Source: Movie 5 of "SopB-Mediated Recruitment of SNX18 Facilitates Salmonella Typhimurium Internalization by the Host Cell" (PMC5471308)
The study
The authors add invasive Salmonella Typhimurium to cultured human cells on the microscope stage, film the first minutes of infection by confocal microscopy, and ask what SNX18, a sorting nexin with SH3, PX and BAR domains, does during bacterial entry.

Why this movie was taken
It is one of a set comparing full-length SNX18 with two altered versions. Here HEK293 cells, 16 h after transfection, express EGFP-tagged SNX18:R303Q (green), with a point mutation designed to disrupt phosphoinositide binding by the PX domain. The bacteria express a red fluorescent protein (red). Single panel, apparently a single confocal section; 0.1 min between frames, filmed within 1–5 min post infection. The printed clock runs from 0.0 to 1.9 min; whether its zero is the moment of bacterial addition is not stated. No scale bar is visible in the frames supplied.

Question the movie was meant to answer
Where is the mutant protein before and during contact with a bacterium, does its distribution change, and what does the bacterium do over time?

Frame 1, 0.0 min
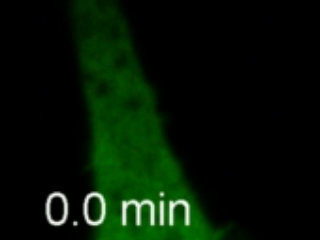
An arm of a HEK293 cell lies ready for infection, with its mutant SNX18 spread through the cytosol and no bacterium yet in view. From other work, Salmonella docks on a host cell and injects effectors through its type III secretion needle. These effectors drive actin-rich ruffles that engulf the bacterium, and one of them, SopB, also remodels membrane phosphoinositides. Normal SNX18 is suited to act at such sites: its PX domain binds phosphoinositides, its BAR domain senses or bends curved membrane, and its SH3 domain binds partners such as dynamin and N-WASP, linking membrane to scission and actin assembly. The R303Q mutation is meant to remove the lipid contact, so the test is whether the protein can still gather where a bacterium touches.

At this moment EGFP-SNX18:R303Q fills the cell arm without a bright rim along the plasma membrane or distinct puncta, as expected of a mostly soluble pool. It is excluded from several rounded compartments, probably vesicles or other organelles. The stronger signal toward the broader part of the arm probably reflects more cytoplasm in the optical section. A few fine projections leave the edge, perhaps filopodia or retraction fibres, but no ruffle is visible.

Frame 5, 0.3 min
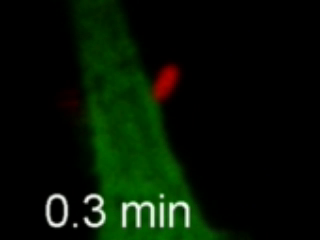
A Salmonella has reached the cell arm and stayed there, the first step of infection. It appears within about 0.1 min, and its near pole remains against the same stretch of plasma membrane through 0.3 min. A second bacterium lies close to the same side at 0.2 min but is gone from the section by 0.3 min, when a faint bacterial signal appears across the arm. These are probably motile cells passing through the optical plane. In other work, flagellated Salmonella swim along host surfaces before docking, first reversibly, then more firmly through adhesins and the type III system. The first bacterium's persistence suggests docking, though effector injection cannot be seen here. Its apparent lengthening is probably a tilt into the section rather than growth.

EGFP-SNX18:R303Q forms no focus or cup at the contact, and no ruffle rises. The slightly stronger signal along both margins is not specific to the bacterium. This fits lost lipid binding, but some 12 s of contact may simply be too early for recruitment.

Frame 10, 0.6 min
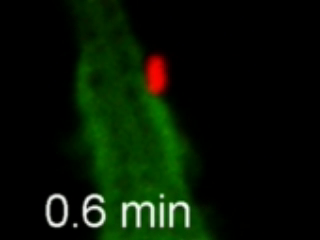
The Salmonella strengthens its hold on the cell, turning from pole-first contact to lie nearly along the plasma membrane. It swings by nearly 30° between 0.3 and 0.6 min, mostly before 0.5 min, while its lower pole stays at the cell edge. Side-on contact probably lets more adhesins and secretion needles reach the host. Flagellar motion, spreading adhesion or movement of the cell edge could each have turned it. Its stronger signal probably means that it now lies more fully in the section.

The host answers early and next to the contact: at 0.4 min, during the turn, the edge just beyond the lower pole pushes out by about a sixth of a bacterial length. By 0.5 min this bump has spread along the flank as a brighter band, which is fuller still at 0.6 min. This could be early ruffling, but faint veils and a bulge also appear on the opposite margin, and a focus shift may contribute. EGFP-SNX18:R303Q is brightest in the flank beside the bacterium, as a broad band rather than a cup, so cytosol filling thicker cytoplasm explains it as well as weak recruitment does. The bacterium remains outside.

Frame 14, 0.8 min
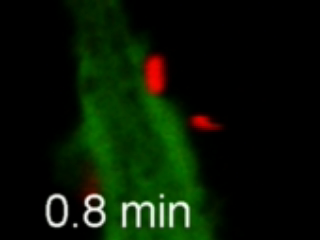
The host cell is now pushing out its margin around the docked Salmonella, which strengthens the earlier suggestion of ruffling. From 0.7 min, the flank beyond the bacterium's lower pole swells into a shoulder, and a small, faint projection rises beside the upper pole, clearer by 0.8 min, leaving the bacterium in a shallow recess. The bacterium itself hardly moves, so drift of the whole field cannot explain this. Injected effectors that activate Rho-family GTPases and actin assembly are the probable cause, though neither is labelled. A faint veil also spreads from the opposite margin, where other bacteria pass, so the activity may not be confined to one contact.

EGFP-SNX18:R303Q fills the shoulder as a broad band, by 0.8 min about 1.8 times as bright as the arm's interior, with no rim or cup against the bacterium. The interior has dimmed as both margins brightened, the bacterium's side more. Cytosol crowded out of an organelle-rich interior could do this, but so could weak binding at the cortex.

More Salmonella arrive: one touches the docked bacterium's upper pole at 0.7 min but is gone by 0.8 min, when another, probably swimming, lies just off the swollen flank. Such brief visits contrast with the first bacterium's stable hold.

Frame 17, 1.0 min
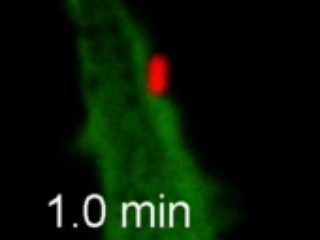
The host cell keeps remodelling its edge, but its protrusions do not close around the docked Salmonella. By 0.9 min the faint veil on the opposite margin has drawn back into a small point, which shortens further by 1.0 min, while a new thin veil spreads from the bacterium's side, well beyond its lower pole. The shoulder there stops growing and slims slightly, and the small projection beside the upper pole gives way to a fuller, smoother margin. Such turnover within seconds fits actin-driven lamellae extending and retracting. With activity this scattered, ordinary edge motility now explains it about as well as a local response to effectors, so my earlier case for invasion ruffling is weaker.

The bacterium stays side-on and outside, nudged slightly outward, perhaps by the filling margin. The passing bacteria have left the section by 0.9 min, as expected of swimmers.

EGFP-SNX18:R303Q stays stronger along the margins but forms no focus or cup at the bacterium, despite more than 40 s of contact. In the study's recording of full-length SNX18, a bright cup appears about 25 s after the bacterium comes into view. "Too early" is therefore a weak explanation here, although ruffling may start later in one cell than in another.

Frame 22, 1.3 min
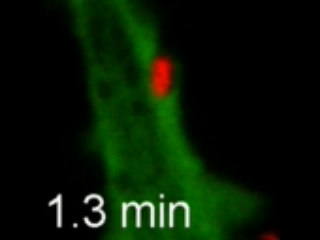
The host cell now begins to wrap the docked Salmonella. From 1.2 min a thin fold rises from the shoulder at its lower pole, and by 1.3 min it runs faintly up the bacterium's outer face while the margin at the upper pole fills out. The bacterium now sits in a deepening pocket, which favours a local response to it over chance edge motion. Effector-driven actin assembly is the likely engine, though a ruffle passing over from another plane could look similar. The pocket is not visibly sealed.

The arm shifts slightly toward the bacterium's side and carries the bacterium with it, as firm attachment predicts. Farther along that side, the thin veil thickens into a broad, pointed lamella as the opposite point withdraws, so edge activity is still not confined to the contact. Other bacteria only pass nearby.

EGFP-SNX18:R303Q is dimmer in the fold than in the shoulder, as expected of cytosol in a thin sheet. The shoulder just beyond the lower pole is now the brightest stretch of this margin, though only modestly. After about a minute of contact, the mutant forms no concentrated cup.

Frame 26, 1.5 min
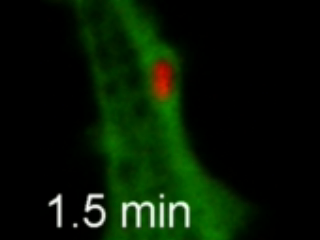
The host cell now carries its margin right around the Salmonella, so in this section the bacterium has cytoplasm on every side. The fold on its outer face lengthens toward the upper pole by 1.4 min. By 1.5 min the margin there has swollen into a rounded cap that meets it, while the bacterium barely moves: the cell is growing over it rather than the bacterium pushing in. Closure within about 1.4 min of contact fits actin-driven ruffling triggered by effectors. One plane cannot show whether the pocket is sealed above and below or cut free from the surface. The bacterium's weaker signal, with EGFP overlapping its lower pole, probably reflects a slight tilt or overlying cytoplasm.

EGFP-SNX18:R303Q fills the cap about as strongly as the neighbouring margin and stays dim in the thin outer wall, so no concentrated ring forms. Its strongest patch, just beyond the lower pole, is about twice the interior but only some 20% brighter than the same margin farther along, so thicker cytoplasm or weak recruitment could produce it. Full-length SNX18, in the study's own recording, rings its bacterium at about four times the cytosol. Engulfment thus proceeds without that burst, though endogenous SNX18 may be helping. The distant lamella loses its pointed tip, consistent with ordinary edge turnover.

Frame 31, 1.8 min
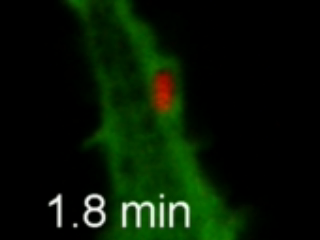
The enclosed Salmonella now travels with the part of the arm that holds it. The bacterium moves by roughly a quarter of its length toward the broader part of the arm, about a tenth of its length every 6 s, and the cap over its upper pole follows. Organelles beside it and farther up the arm move the same way by a similar amount, while one farther down barely moves. Whole-field drift is therefore unlikely, but so is transport of the pocket alone: this stretch of the arm is probably flowing, contracting or bending. The outer wall persists and thickens slightly, while the cap flattens and dims, as expected if the ruffle is settling. The bacterium remains at the cell edge, with no sign of deeper transport, and whether the pocket has sealed is still unknown.

EGFP-SNX18:R303Q loses its modest patch beyond the lower pole and still forms no ring or focus, even about 1.6 min after contact. A burst of recruitment before or during enclosure is therefore not seen here, although a thin, weak layer could be missed.

Elsewhere, the distant lamella withdraws as a filopodium-like spike extends from the opposite margin from 1.7 min, so ordinary edge turnover continues alongside uptake.

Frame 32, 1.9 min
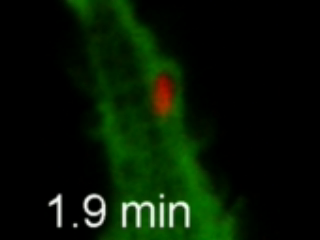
The host cell still holds the Salmonella in its pocket at the cell edge, and uptake has gone no further in this plane. The bacterium keeps sliding toward the broader part of the arm at nearly its earlier pace, again together with organelles beside it, so the movement of this stretch of arm has not stopped. It looks a little narrower and dimmer, probably because it is tilting or leaving the section, and cytoplasm still separates it from the outside. Elsewhere, the spike on the opposite margin fades to a stub while faint veils and a fine projection appear along other edges, in keeping with ordinary edge turnover.

EGFP-SNX18:R303Q stays excluded from organelles and stronger along the margins than inside, with no ring or focus around the bacterium after about 1.7 min of contact. Across the movie, the mutant enters the engulfing folds without the bright burst at the bacterium that the study's recordings show for full-length SNX18 and, less strongly, for SNX18 lacking its SH3 domain. This supports a need for PX-lipid binding in recruitment, though one cell of each kind is thin evidence. Because the bacterium was still enclosed, the mutant does not block early engulfment here, though endogenous SNX18 may contribute.

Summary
Salmonella enters a host cell by docking and injecting effectors; in other work these drive actin-rich ruffles, and SopB helps build phosphoinositides there, probably PI(3,4)P2 (PMC3136525). Normal SNX18 could couple such lipids and curved membrane to scission and actin assembly; R303Q is designed to weaken lipid binding. At 0.0 min the mutant fills the HEK293 arm diffusely and is excluded from rounded organelles. One Salmonella attaches by a pole at about 0.1–0.3 min and lies nearly along the membrane by 0.5–0.6 min, while others only pass by. The cell edge bulges beside its lower pole at 0.4 min and grows into a shoulder by 0.7–0.8 min, though distant margins also extend and retract. From 1.2 min a thin fold climbs its outer face, and by 1.5 min cytoplasm surrounds it in this section. Bacterium, pocket and neighbouring organelles then slide along the arm at a nearly steady pace to 1.9 min, but the bacterium stays at the cell edge. Effector-driven actin assembly is the probable engine, though neither effectors nor actin are labelled, and sealing cannot be judged.

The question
Largely answered for this cell. Before contact the mutant is diffuse, without a bright rim or puncta (0.0 min). During contact its distribution does change: the interior dims by about a quarter while the margin on the bacterium's side brightens, ending about 1.8 times the interior, against about 1.4 on the opposite side. The brightest patch lies just beyond the bacterium's lower pole at 1.4–1.5 min, only some 20% above the rest of that margin, and then fades. Thicker cytoplasm, a focus shift or weak cortical recruitment could explain this. No concentrated cup or ring forms, even when the bacterium is surrounded (1.5, 1.9 min). In the study's other recordings, full-length SNX18 rings its bacterium at about four times the cytosol within half a minute of the bacterium's appearance, and SNX18 without its SH3 domain reaches about twice. The missing burst therefore fits lost lipid binding, on the evidence of one cell of each kind. The bacterium docks, turns and is enclosed in this plane. A cell probably containing endogenous SNX18 cannot show whether lipid binding is needed for entry.

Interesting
1. The mutant's signal shifts from nearly even to stronger along the margins, most on the bacterium's side. The remaining BAR or SH3 domains might hold some protein at the cortex, or organelles or a focus change might dim the interior. The contrast is clear, the cause uncertain. Z-stacks with a soluble fluorescent protein and a membrane dye would separate these.

2. The cell edge first bulges beside the bacterium's lower pole while the bacterium is turning side-on, about 0.8 min before the first fold. The bulge could help turn the bacterium, or wider contact could help effector delivery. I am confident of the order, but not of the causes, and distant edges were moving too. An actin reporter, with secretion-deficient and non-flagellated mutants brought into contact by centrifugation, would help separate them.

3. The enclosed bacterium moves by over a third of its length in 0.4 min, and organelles beside it move the same way while one farther down the arm stays put. Flow, contraction or bending of this stretch of arm fits better than transport of the pocket alone. The shared movement is clear, the mechanism a guess. Cortical tracking, myosin inhibition and an outside-only antibody against bacteria would test flow, contraction and sealing.

